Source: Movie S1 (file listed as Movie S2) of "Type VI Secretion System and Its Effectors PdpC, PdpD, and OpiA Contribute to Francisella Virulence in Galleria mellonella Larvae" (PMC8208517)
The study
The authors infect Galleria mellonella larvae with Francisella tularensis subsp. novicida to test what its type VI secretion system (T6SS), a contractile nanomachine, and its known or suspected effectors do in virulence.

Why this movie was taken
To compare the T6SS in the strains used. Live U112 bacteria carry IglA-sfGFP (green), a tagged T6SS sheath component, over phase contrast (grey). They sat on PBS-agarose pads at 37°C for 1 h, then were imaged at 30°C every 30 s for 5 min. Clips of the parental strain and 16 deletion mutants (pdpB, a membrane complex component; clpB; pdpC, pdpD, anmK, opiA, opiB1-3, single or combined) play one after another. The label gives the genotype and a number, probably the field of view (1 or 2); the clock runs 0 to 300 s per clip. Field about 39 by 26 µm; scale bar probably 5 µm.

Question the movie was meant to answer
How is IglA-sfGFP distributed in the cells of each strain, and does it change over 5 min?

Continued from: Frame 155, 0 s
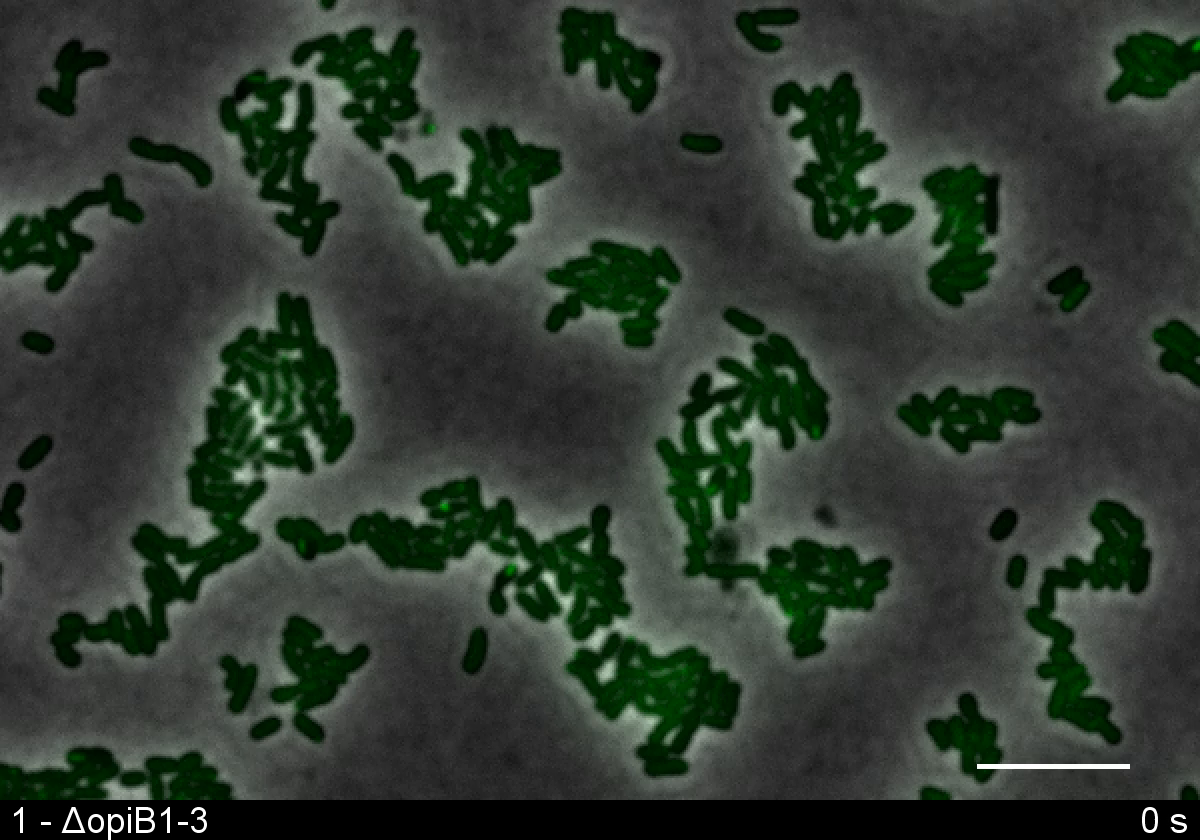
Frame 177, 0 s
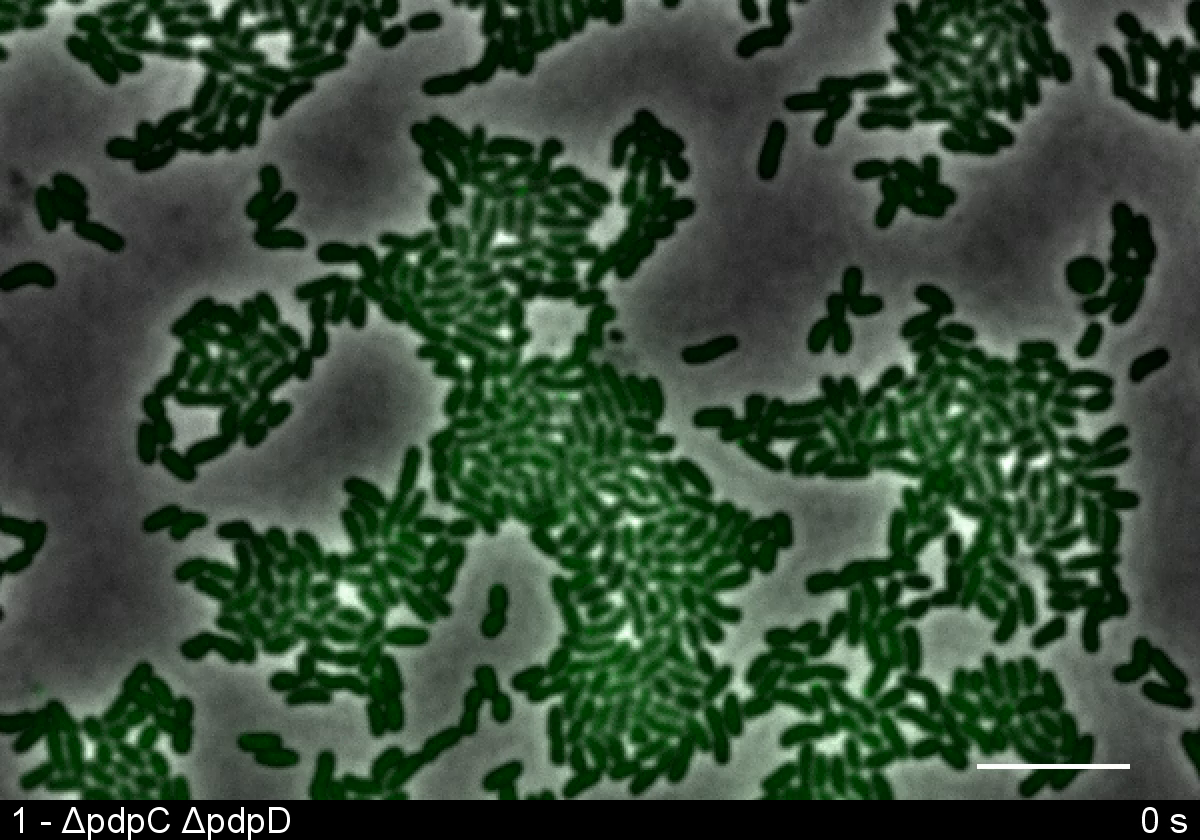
Without the three OpiB proteins, cells still build and dismantle sheaths, so this set is needed for neither step. In the first field, a focus in the horizontal chain was gone from its original place by 120 s, and a small cluster with only diffuse IglA-sfGFP gained spots by 120 s that had faded by 210 s. In the second field, a cell in a crowded cluster held an elongated sheath at 0 s, a compact spot by 120 s and little by 210 s, in the order expected for contraction and then disassembly. A cell in a T-shaped chain instead gained a focus that lasted, as some parental cells do.

The ΔpdpC ΔpdpD cells now on view make IglA, but almost all is diffuse, with at most a faint spot or two. Each single mutant assembled sheaths, so losing both effectors may make assembly rarer, perhaps because loaded cargo helps initiate it. One time point cannot distinguish this from chance or from weak foci hidden by the bright crowding. One cell has rounded up, probably from envelope damage.

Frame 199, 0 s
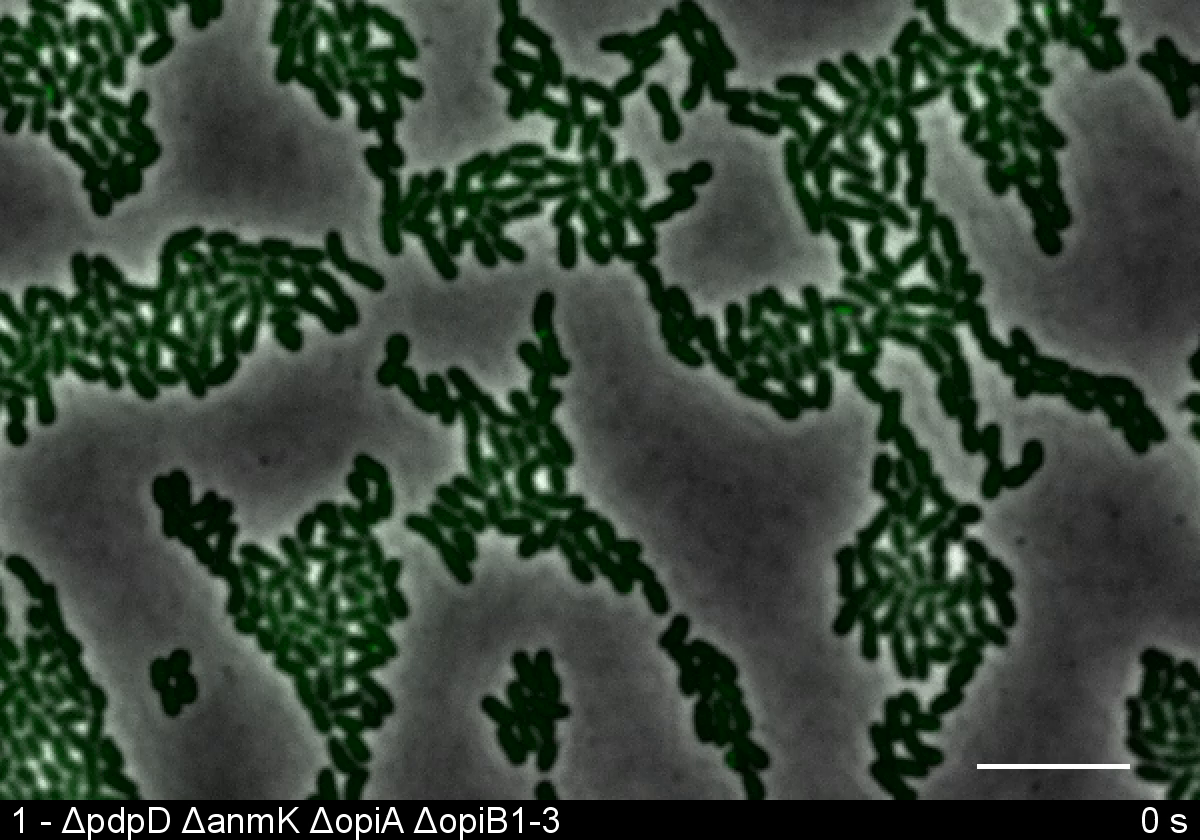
Cells lacking both PdpC and PdpD still build, contract and dismantle sheaths, so neither effector is needed for the cycle, even in combination. In the first field, a cell at a cluster's edge gained IglA-sfGFP signal by 90 s that was elongated at 120 s, compact at 150 s and gone by 300 s. In the second, an elongated sheath shrank to a small spot by 60 s and then faded over about two minutes. A nearby cell showed the whole sequence: a spot at one end at 0 s grew into a rod by 60 s, was shorter and brighter by 90 s, and had dwindled away by 240 s. Foci stayed rare, so these effectors might still affect how often assembly starts, although an earlier study found no significant change in this double mutant [PMC5481754]. The rounded cell stayed round, consistent with lasting envelope damage.

The ΔpdpD ΔanmK ΔopiA ΔopiB1-3 cells now on view hold a few scattered foci, one elongated, so assembly survives losing this whole set. They lack PdpD yet show fewer foci than the ΔpdpD single mutant, which weakens the idea that PdpD loss alone makes sheaths more abundant. Turnover here is untested.

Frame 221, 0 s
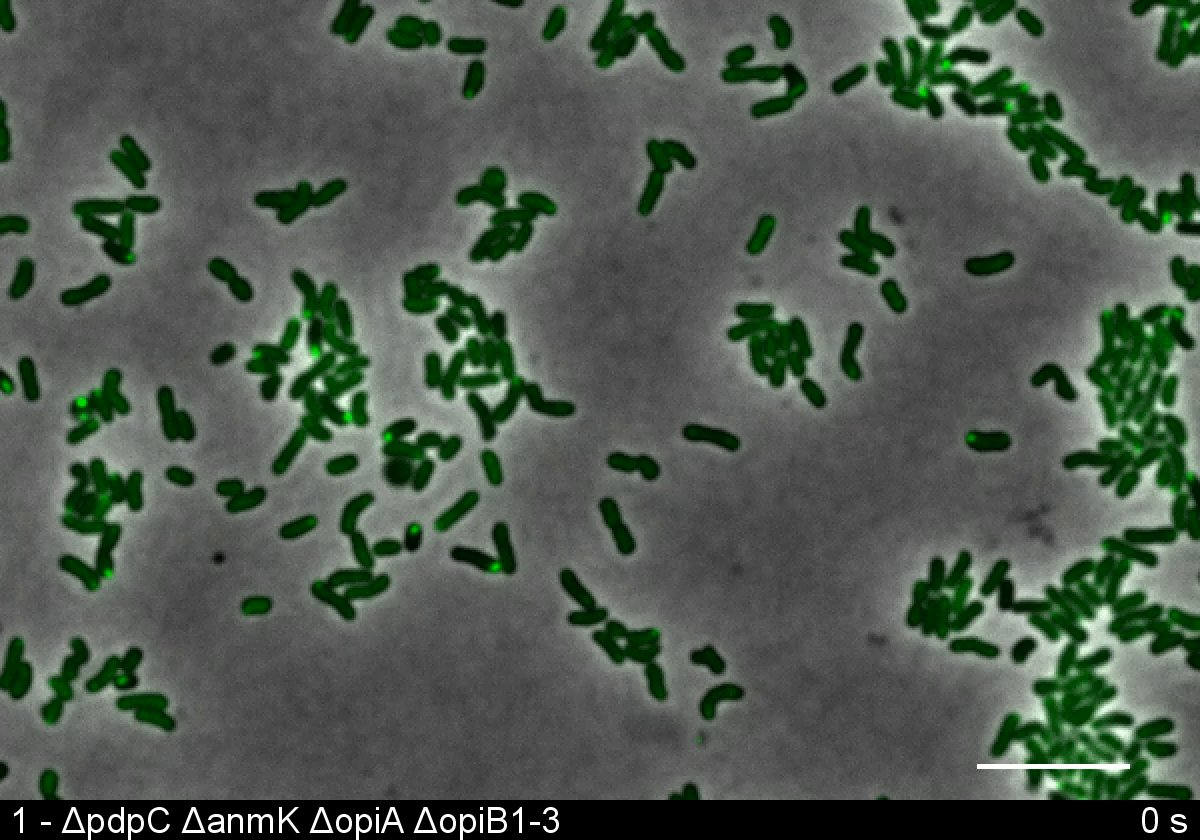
Cells lacking PdpD, AnmK, OpiA and all three OpiB proteins still complete the sheath cycle, so this whole set is needed for neither assembly nor recycling. In the first field, the elongated IglA-sfGFP structure where clusters meet had faded by 120 s and was gone by 210 s, while a cell in another cluster had gained a focus by 120 s. In the second field, one focus at a cluster's edge faded away, another appeared by 120 s and was lost by 210 s, and an elongated one became more compact, probably by contraction. Foci stayed few, further evidence that losing PdpD does not itself make sheaths abundant.

The ΔpdpC ΔanmK ΔopiA ΔopiB1-3 cells now on view assemble IglA readily: many hold bright, often polar foci. An isolated cell has one at its pole and a dark cytoplasm, as if one structure had taken up most soluble IglA. Sparse loading may make foci easier to see, and only later times can distinguish frequent assembly from slow recycling. One swollen, round cell probably has envelope damage.

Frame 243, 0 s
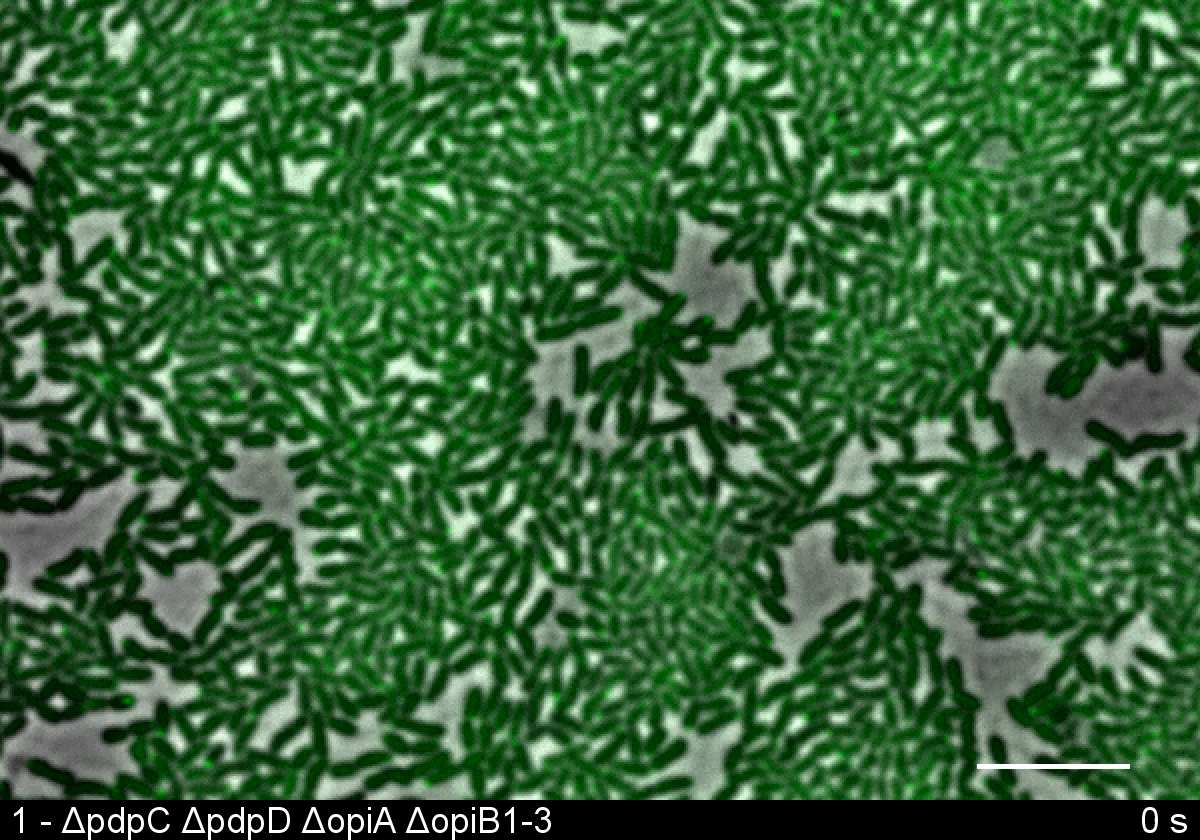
Cells lacking PdpC, AnmK, OpiA and all three OpiB proteins cycle their sheaths actively, so their many foci reflect ongoing assembly rather than the recycling block seen without ClpB. In the first field, several foci in the central cluster faded by 120 to 210 s. A small separate group with only diffuse IglA-sfGFP at first gained a focus by 120 s; this was brighter at 210 s, while the cytoplasm nearby had darkened, again as if one sheath recruits much of the soluble pool. In the second field, two foci shrank and were lost, while another cell gained one by 210 s. The swollen cell stayed round.

The ΔpdpC ΔpdpD ΔopiA ΔopiB1-3 cells now on view form a nearly continuous layer and keep almost all IglA diffuse, with only a few small spots among hundreds of cells. Assembly can probably still start. Foci were also rare in ΔpdpC ΔpdpD, so losing both might reduce initiation, but both fields are crowded, which could hide weak foci. Turnover is untested.

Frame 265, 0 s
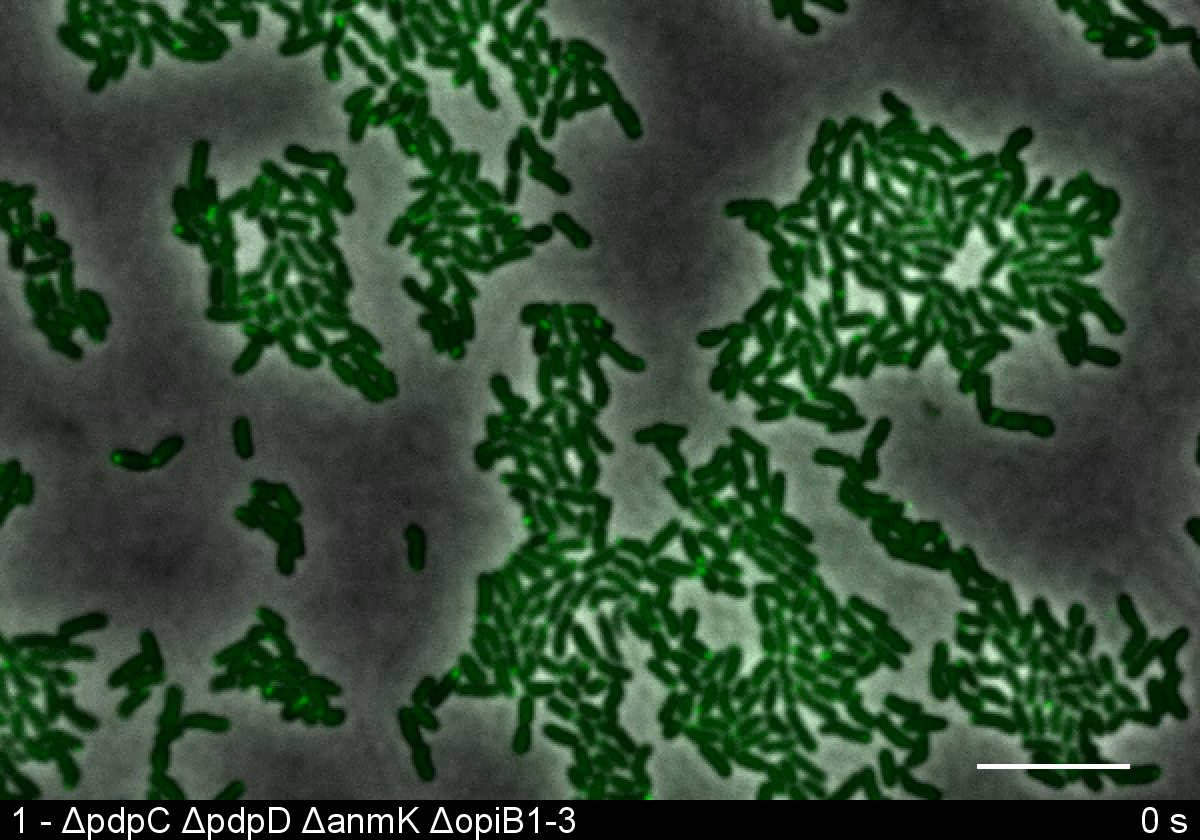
Cells lacking PdpC, PdpD, OpiA and all three OpiB proteins still assemble and dismantle sheaths, though few do so at once. In the first field, a bright IglA-sfGFP focus beside an open gap was gone by 120 s, while another cell gained one by 210 s. In the second, two neighbouring foci appeared by 120 s and were no longer distinct by 210 s, whereas another that appeared nearby was still there. This is turnover, unlike the fixed foci of ΔclpB cells.

The ΔpdpC ΔpdpD ΔanmK ΔopiB1-3 cells now on view form looser clusters, and many hold foci, including a bright polar one in an isolated pair and an apparently elongated one at a cluster's edge. They too lack both PdpC and PdpD, which weakens my earlier suggestion that losing both reduces initiation; crowding, growth state or display scaling may better explain the rarity. Their turnover is untested.

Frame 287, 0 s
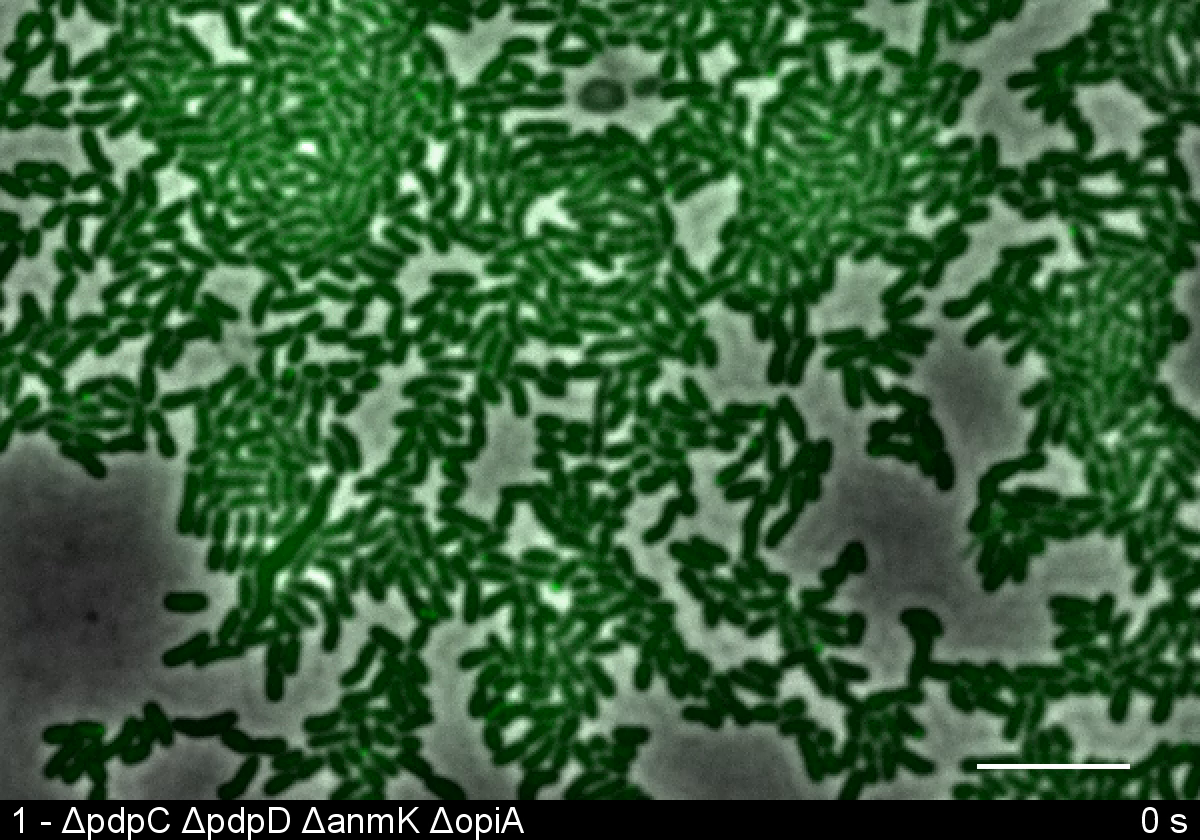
Cells lacking PdpC, PdpD, AnmK and all three OpiB proteins still build and dismantle sheaths, so these proteins are dispensable together. In the first field, the upright cell at the end of a chain had only diffuse IglA-sfGFP until 120 s and held a bright focus near its tip by 210 s. Meanwhile, a bright focus in the large cluster nearby faded by 120 s, probably through disassembly after contraction. The polar focus in the isolated pair lasted to 210 s. In the second field, one focus at a cluster's edge also persisted, while a cell in a chain gained one by 210 s.

The ΔpdpC ΔpdpD ΔanmK ΔopiA cells now on view are densely packed and keep nearly all IglA diffuse, with a few small foci. Assembly can probably start, but turnover is untested. Rare foci again coincide with crowding, so density or growth state may matter more than genotype. One long cell, several times normal length, has probably failed to divide, and one pale round cell without IglA signal is probably dead.

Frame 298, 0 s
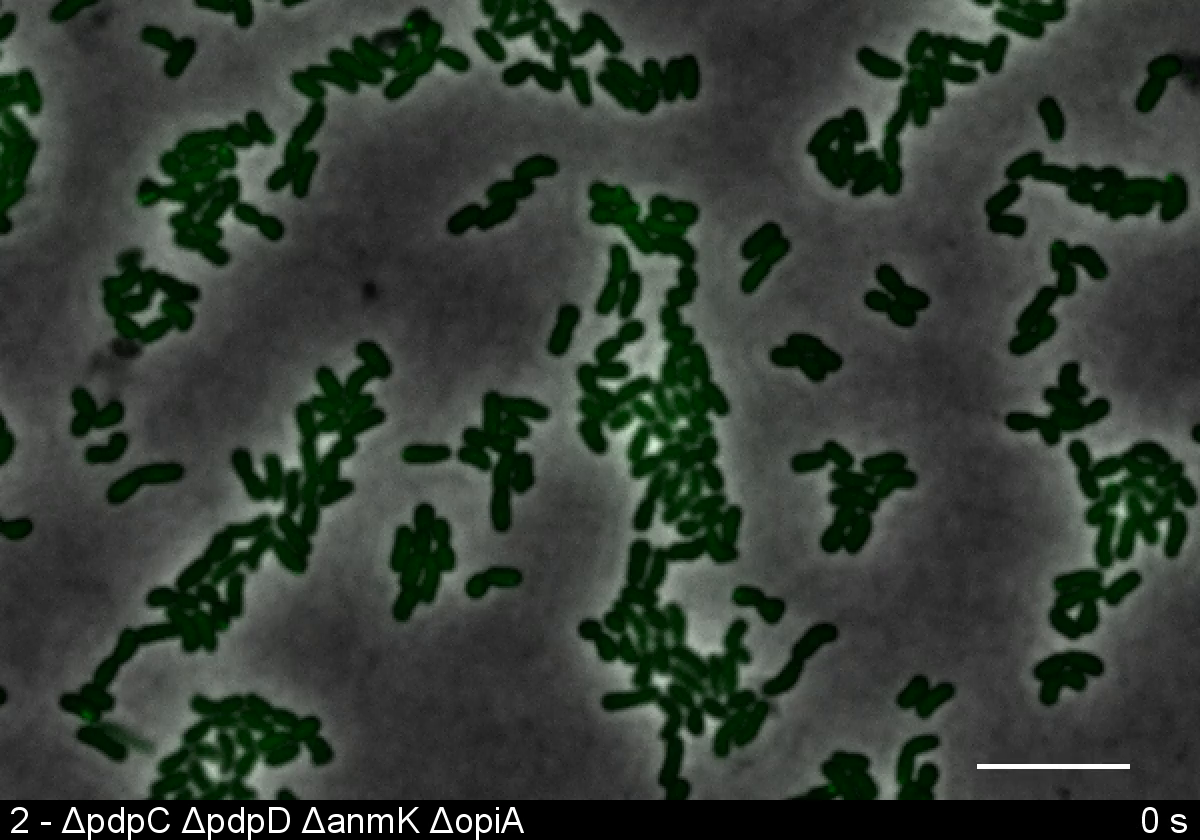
Cells lacking PdpC, PdpD, AnmK and OpiA still assemble and dismantle sheaths, so this combination is not needed for the cycle either. In the first field, a bright IglA-sfGFP focus near the long cell was lost by 60 s. A cell end bordering a small gap held a clear focus at 120 s that lasted through 210 s and had faded by 270 s, probably because its sheath contracted and was taken apart. Another focus was present at 120 s and gone by 270 s, while one beside a bright gap persisted. The long cell did not divide, though five minutes is too short to expect it.

The second field, now on view, is much sparser, yet most IglA is still diffuse and only a few cells hold foci, some near a pole. This weakens my suggestion that crowding explains their rarity: genotype, growth state or simply low, variable initiation remain possible, and dim display could hide weak sheaths.

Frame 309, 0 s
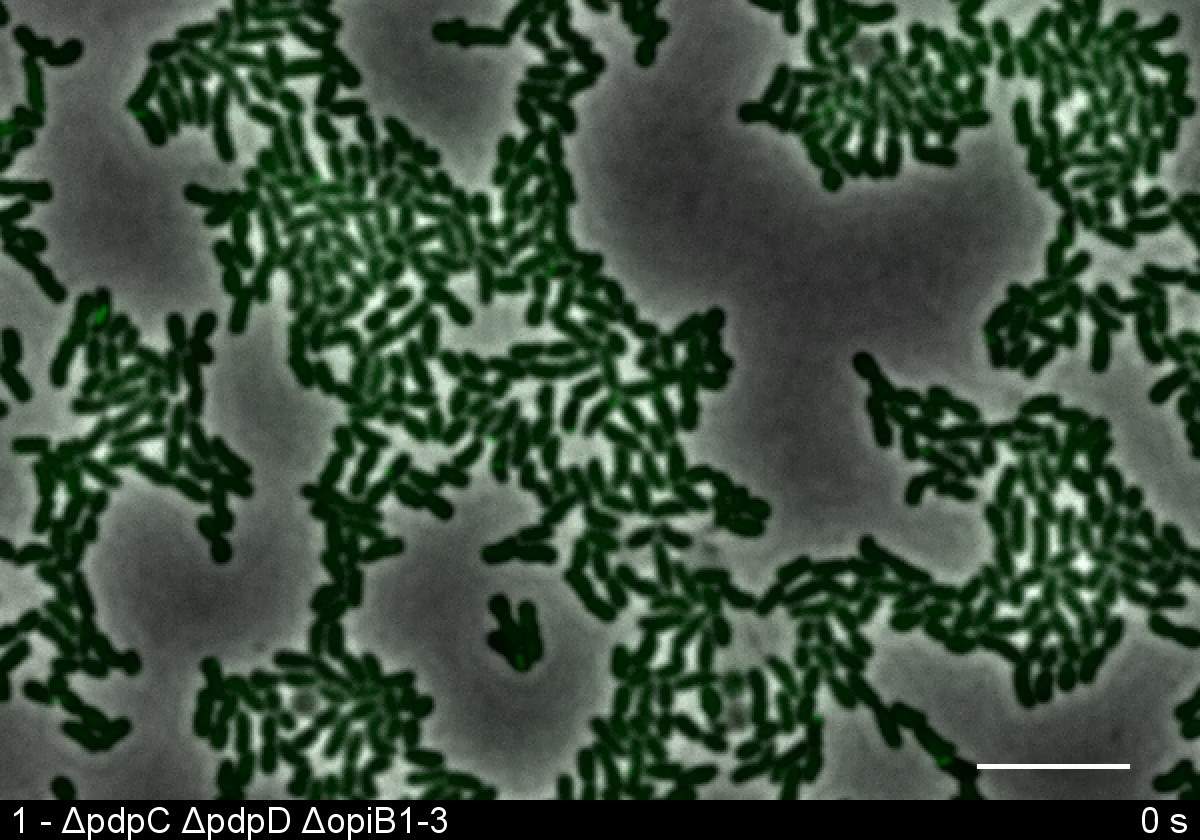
Cells lacking PdpC, PdpD, AnmK and OpiA also cycle their sheaths when sparsely loaded, so this second field confirms that crowding does not drive their turnover. A cell on the flank of the central column shows this best. It had only diffuse IglA-sfGFP at 60 s, a faint signal at 120 s and a bright focus at 150 and 210 s that had dwindled by 270 s. IglA thus gathers over about a minute, and the structure is lost within a few more, probably by contraction and then disassembly. A cell at the column's top began gaining a focus by 210 s that was clearer at 270 s. Most other cells kept IglA soluble, so at any moment few initiate.

The ΔpdpC ΔpdpD ΔopiB1-3 cells now on view are crowded and mostly diffuse too. A bright, elongated structure at one cluster's edge and a focus in an isolated group suggest that assembly can start; turnover is untested.

